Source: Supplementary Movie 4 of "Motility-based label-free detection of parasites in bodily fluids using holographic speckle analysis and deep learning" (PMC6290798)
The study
The authors build a portable lensless holographic imager (650 nm laser diode, CMOS sensor) that screens fluid in glass capillaries, and test it for detecting unstained parasites.

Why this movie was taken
It is a preliminary test on a second parasite, Trichomonas vaginalis (cultured strain G3), in phosphate-buffered saline. No dyes or markers. An overview map (colour scale 0 to 0.2, black to white through red and yellow) shows computed frame-to-frame change; insets No. 1 to 3 mark three signal spots. For each spot, digitally refocused images follow: amplitude on the left (0 to 1), phase on the right (-0.5 to 1.5 pi). The meaning of the dotted red circle is not stated. About 26.6 frames/s; each clip plays three times in real time, so the printed clock restarts. Scale bars: overview 1 mm, insets 50 µm, clips 20 µm.

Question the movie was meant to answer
What does the object at each of the three spots look like in amplitude and phase, and what does it do over time?

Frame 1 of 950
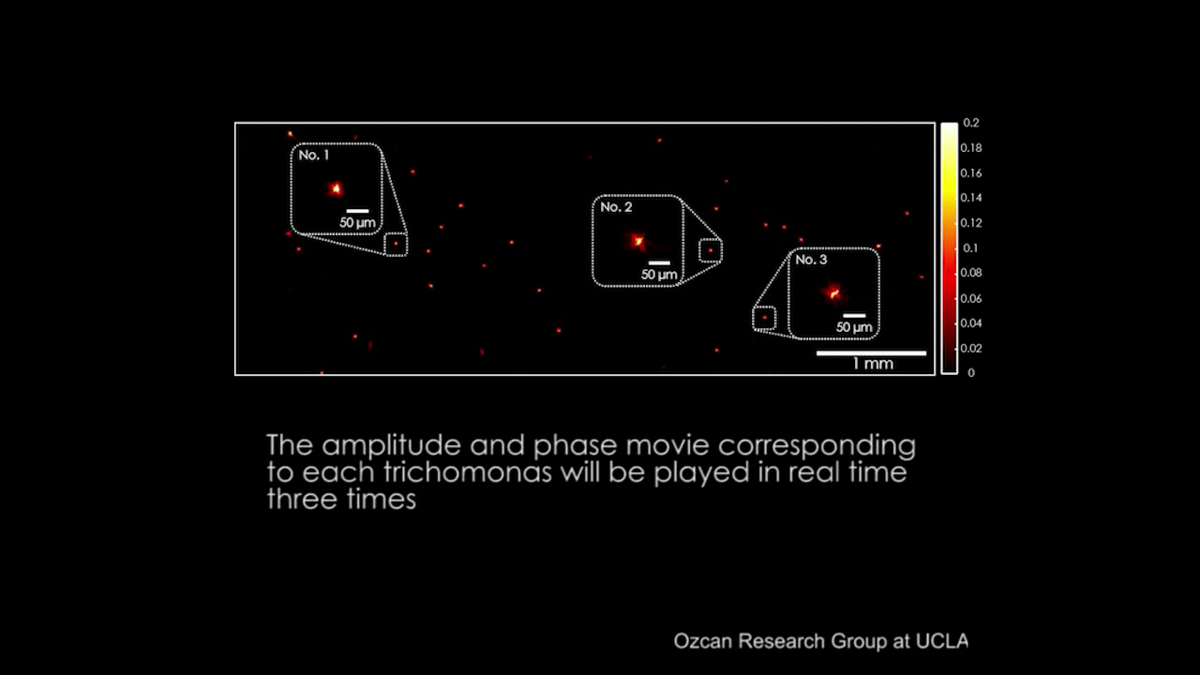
Trichomonas vaginalis is a single-celled flagellate parasite of the human urogenital tract, typically about 10 µm long and pear-shaped. From other work, four free flagella beat at its front end and a fifth runs back along the body, driving an undulating membrane. A stiff microtubule rod, the axostyle, projects from the rear. Together these make the cell jerk, wobble and swim, powered by ATP from glycolysis and hydrogenosomes rather than mitochondria. Buffered saline supplies no nutrients, so cells here presumably move on stored glycogen.

This map records movement, not anatomy: a cell registers only if it changes the light between frames, so still or dead cells would be missing. About thirty compact spots lie scattered across several millimetres, consistent with many separate, active parasites rather than one clump. The three enlarged signals each have a strong core a few tens of micrometres or less across, which suggests cells beating or wobbling nearly in place rather than travelling far. No. 3 is elongated, perhaps from a small shift or rotation. A few fainter smears could be weaker movers or drift.

No cell body or flagellum is visible yet. The refocused clips will test whether each spot is a cell, and whether it swims, turns or beats in place.

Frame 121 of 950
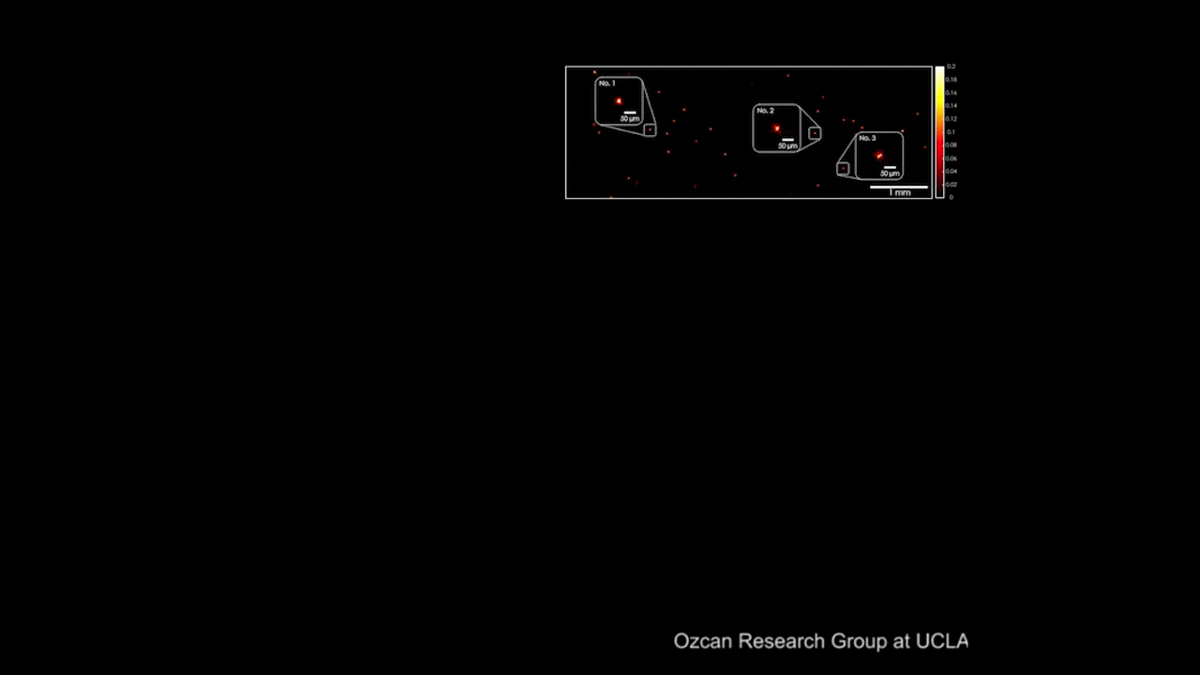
The parasites show no new behaviour over this interval. The same motion map is only shrunk and moved aside to make room for the clips, and the spots keep their positions relative to one another. This constancy does not mean that the *Trichomonas* cells stopped or stayed put, because the map is one fixed summary of change already computed from a recording, not a live view. For the same reason, it cannot show whether a cell beat steadily or in bursts, or which way it turned.

The earlier reading of the three compact cores, cells working mostly in place, is therefore neither strengthened nor weakened. Flagellar beating, rocking of the whole body and flexing of the cell surface could all leave a similar spot. Separating them needs the cell outline followed over time, which the refocused amplitude and phase images should provide.

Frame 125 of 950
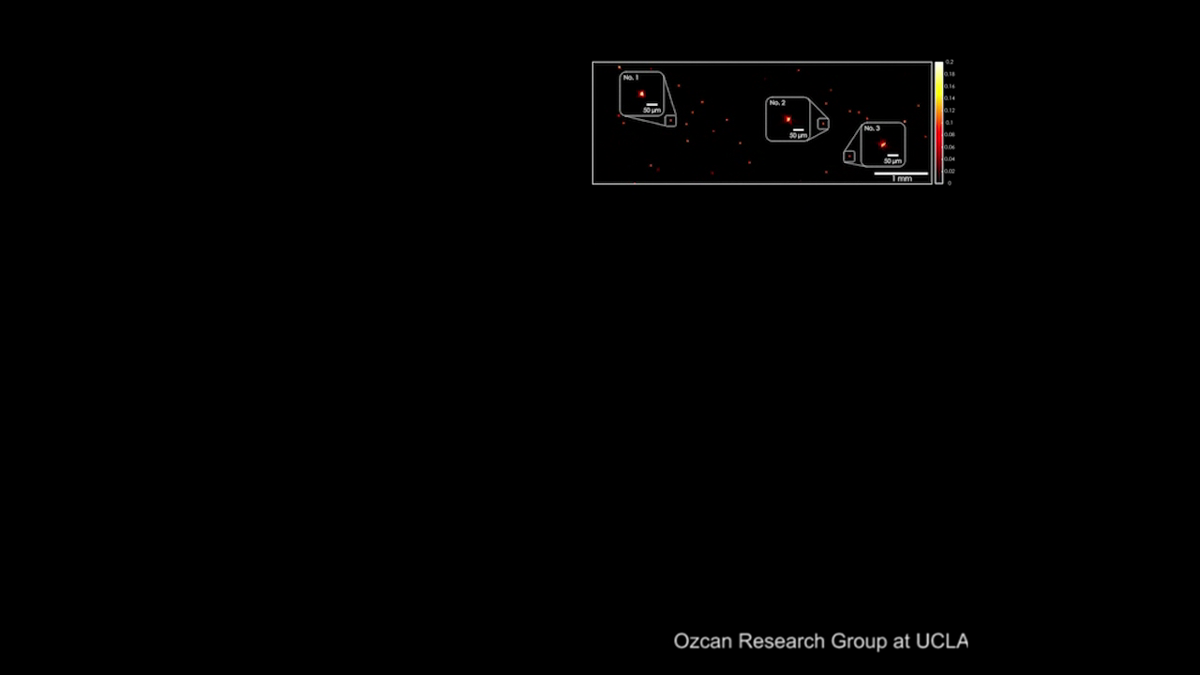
The *Trichomonas* cells show no change in these few frames. The finished motion map simply keeps shrinking as a whole, and its spots hold the same pattern and relative strength, so the smaller spots do not mean that any cell slowed down or moved.

The interval is also too short to expect much: four frames last about 0.15 s. In other work, trichomonad flagella beat several times or more per second, so a live cell could complete only a few strokes in that time, and none would be recorded in a precomputed map. No cell body, flagellum or undulating membrane is resolved yet, so whether the three marked parasites are beating in place, rocking or swimming remains open.

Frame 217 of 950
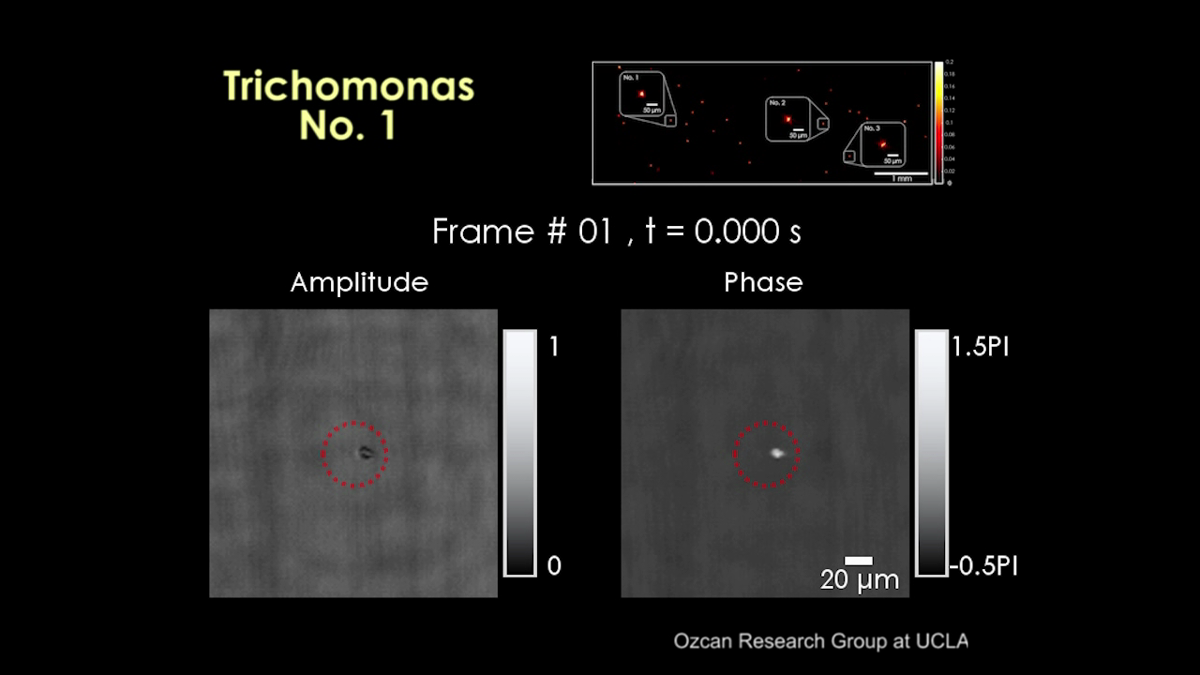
The object at spot No. 1 appears to be a single compact cell, about 10 µm long and slightly narrower, which fits one *Trichomonas* rather than a clump. In phase it stands out brightly from the saline, so light is delayed through its body. Densely packed protein, the nucleus and stored glycogen probably all contribute, giving the cytoplasm a higher refractive index than the surrounding fluid. In amplitude it is a small, uneven dark outline with a paler interior, as expected for an unpigmented cell that mostly scatters light at its curved edges rather than absorbing it.

The body is slightly elongated, but front and rear cannot be told apart. No flagella, undulating membrane or axostyle tip can be made out; in other work, trichomonad flagella are only a fraction of a micrometre thick, probably too fine for this imager. This is the clip's first time point (0.000 s), so it gives the cell's starting position and shape but not yet its motion.

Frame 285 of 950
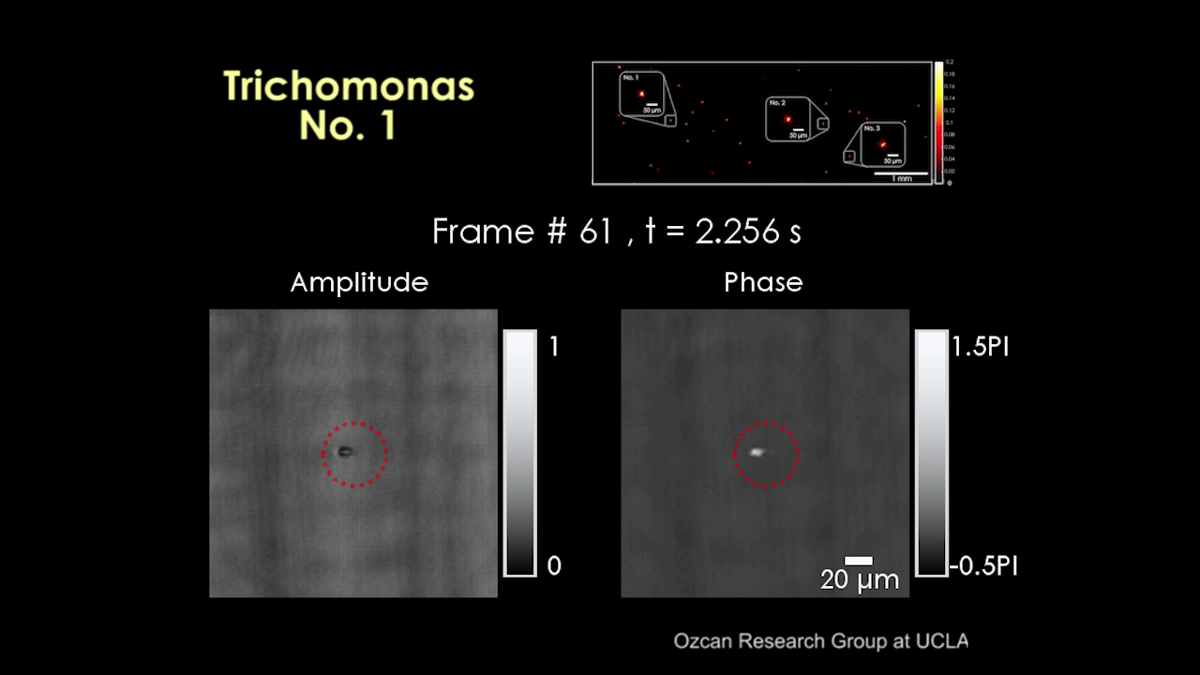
The cell at spot No. 1 is alive and swimming in jerks: over 2.26 s it shifts about 15 µm, roughly one and a half body lengths, while its body turns. Averaged over the jerks it travels at 6 to 8 µm/s, slows to about 4 to 5 µm/s from 0.8 to 1.4 s, then reaches about 10 µm/s. On top of this the body darts forward and slips back by about 1 µm, sometimes 2 µm, roughly three times a second. Such recoil is what large, separate flagellar strokes would give a cell too small to coast, though the flagella themselves are unresolved.

During the slow phase its outline becomes compact and its phase signal brightens; afterwards it lengthens and dims again. A pear-shaped cell would do this if it tipped nearly end-on, so that light crosses more cytoplasm, then rolled back, although brief rounding or a focus change is possible.

Brownian motion would move a cell this size by under 1 µm in that time. Fluid drift could add to the net shift but would not produce the back-and-forth steps, so the earlier guess of beating nearly in place was too restrictive for this cell.

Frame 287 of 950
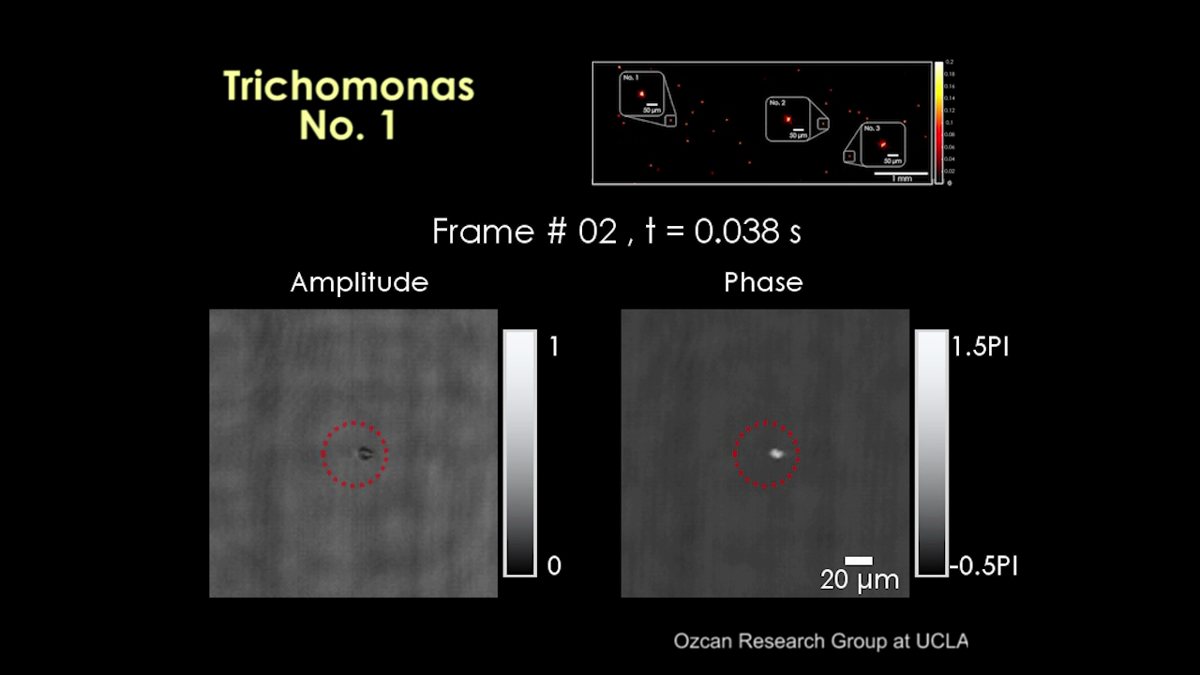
The *Trichomonas* cell did not leap back: the printed clock has restarted at 0.038 s, so this is the same recording beginning again. A real 15 µm jump in two frames would need about 200 µm/s, some twenty times the cell's faster pace in this clip. The replay therefore adds no independent evidence that the cell repeats its slowing and turning.

Seeing the two ends of the recording together does help. The body has nearly the same length at both, about 8 to 11 µm, with its long axis within about 15 degrees of its net displacement, so the mid-clip compaction was temporary. At both ends the slightly narrower end of the body points backward along the track. That fits a pear-shaped cell swimming blunt end first, probably pulled by its front flagella as in other work, but the narrowing is slight and slow drift could add to the shift. The whole displacement is only about one and a half body lengths, which explains how a travelling cell could still leave a compact spot on the motion map.

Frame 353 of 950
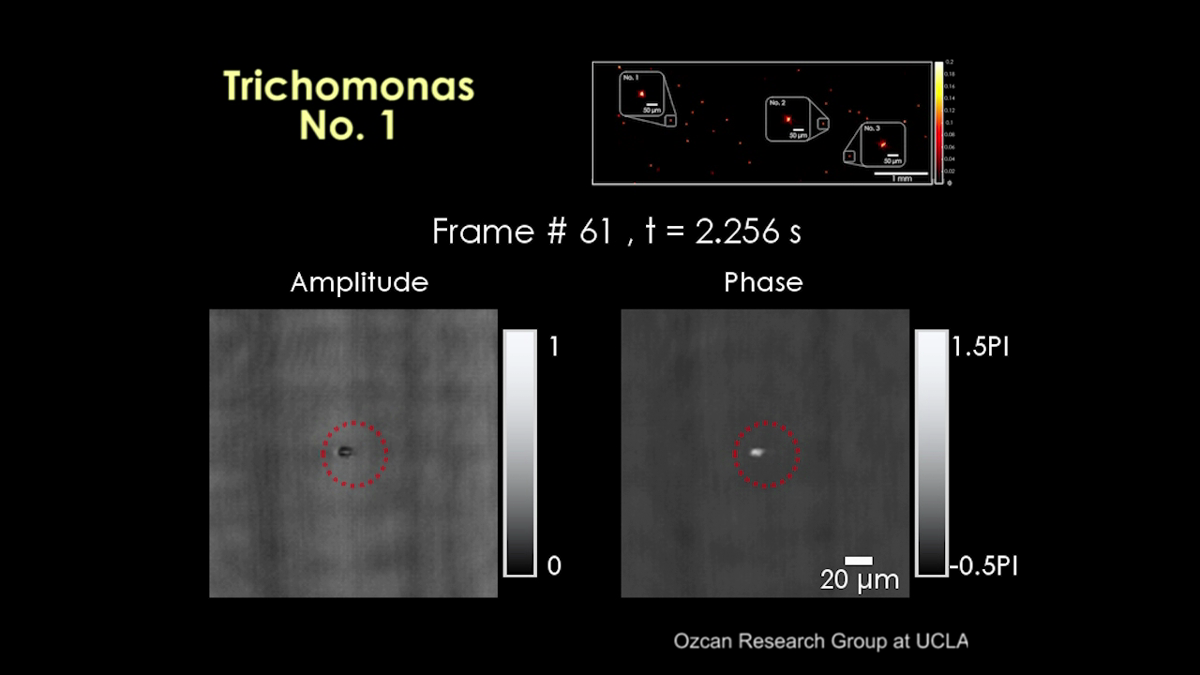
The *Trichomonas* cell does nothing new here, because this is the same 2.26 s recording played again, but a second look shows how its turning and speed are linked. Its long axis rocks: it starts near the line of travel, tilts to about 45 degrees by 0.55 to 0.85 s, comes back level by about 1.1 s, tilts some 20 degrees the other way by 1.6 s, then levels again. The cell is most compact and brightest in phase from about 1.0 to 1.35 s. Its track also bows sideways by about 4 µm.

The slowest progress comes when the body looks most end-on. So the "slowing" may be partly foreshortening: a cell pointed along the light path could keep swimming while moving little across the image. Steady drift would not follow body tilt this way. A curved or helical path, probably from uneven flagellar and undulating membrane strokes, would explain all this, though rounding or a pause in beating would also fit. Depth was not measured here, and the narrow end, when visible, stays behind.

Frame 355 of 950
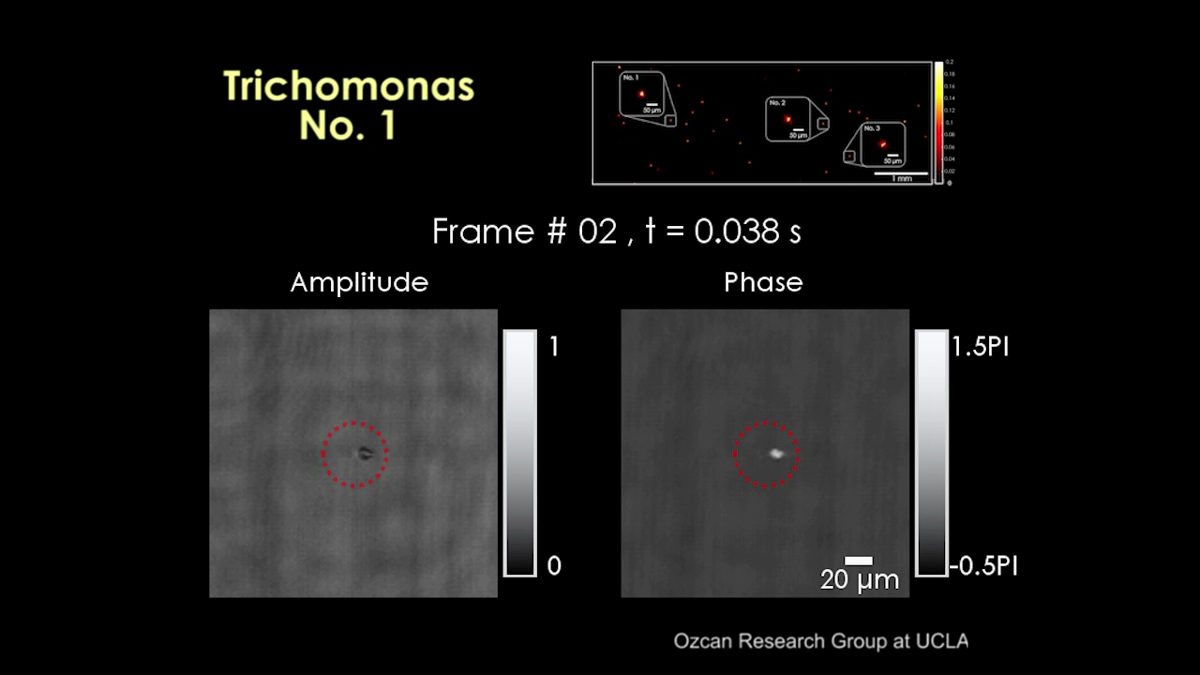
The *Trichomonas* cell has done nothing new. The printed clock has gone back to 0.038 s, so its apparent 14-15 µm return is the third play of the same recording, not a reversal of swimming.

The two end states show net travel rather than a wobble about one point: the cell finishes well over a body length from where it began, and does not regain its first position.

Posture, by contrast, is largely regained. The body is about as long at the end as at the start and lies near the line of travel both times, with its slightly narrower end facing backward. A half-turn in between would have swapped the leading end, so the cell more likely rocked to one side and then the other. A retained leading end is what steady pulling by front flagella would give, although the flagella remain unresolved and local drift was not measured.

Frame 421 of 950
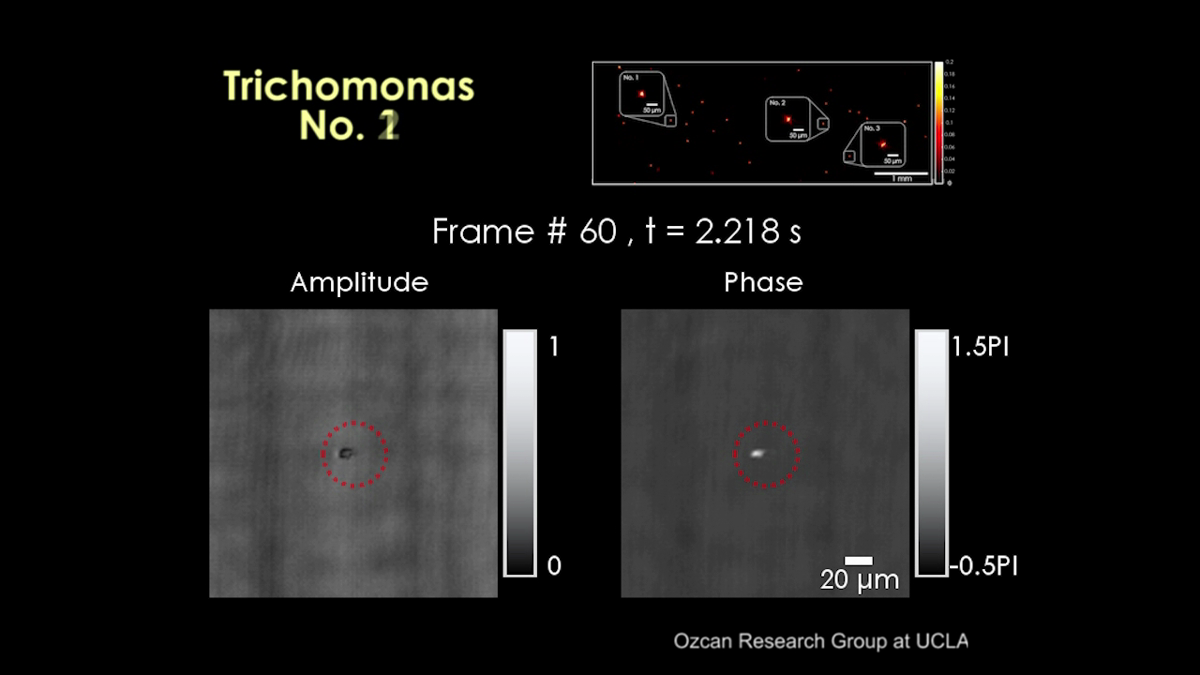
The *Trichomonas* cell adds no new behaviour in this third play, but its sequence of postures shows rocking rather than tumbling. The long axis tilts to about 45 to 50 degrees by 0.85 s; as the body becomes compact and phase-bright that tilt shrinks to about 30 degrees, passes through level near 1.1 to 1.35 s, becomes an opposite tilt of about 20 to 25 degrees by 1.6 s, and is nearly gone by the end. A half-turn would have taken the axis on through upright instead. The slightly narrower end lies behind before and after the compact phase, so the same end probably leads throughout.

That removes the puzzle of a cell turning over while still moving the same way. Rocking of this kind could come from unequal strokes of the flagella and undulating membrane, or from a helical path seen from the side, with the body pointing partly along the light path midway. During the compact phase the axis is poorly defined, so a brief complex turn in depth cannot be excluded. The faint smear behind the cell is too indistinct to be called a flagellum.

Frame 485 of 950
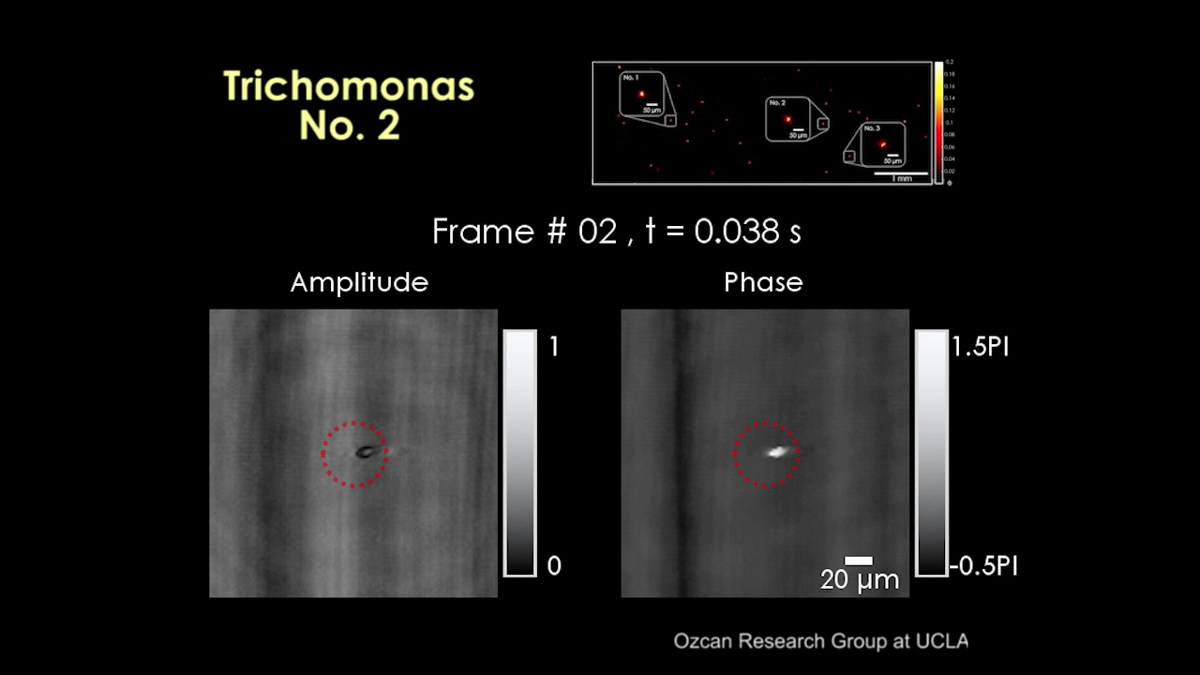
The object at spot No. 2 is most likely a second single *Trichomonas*, and it is a separate cell, so its shape says nothing about how cell No. 1 changed. It is drawn out to roughly 15 µm, a little longer and brighter in phase than No. 1 at the end of its clip. The phase signal again stands well above the saline, and amplitude gives a dark rim around a paler interior, as expected for a dense but unpigmented body lying more side-on.

One end seems to taper, which fits a pear shape. That end could be the rear, where the axostyle projects, but it could also carry unresolved flagella, so swimming direction cannot be inferred. The fainter streaks beyond both ends are more likely light scattered by the cell than appendages.

At 0.038 s into its recording, this cell shows a starting posture; whether it swims, turns or beats in place remains to be seen.

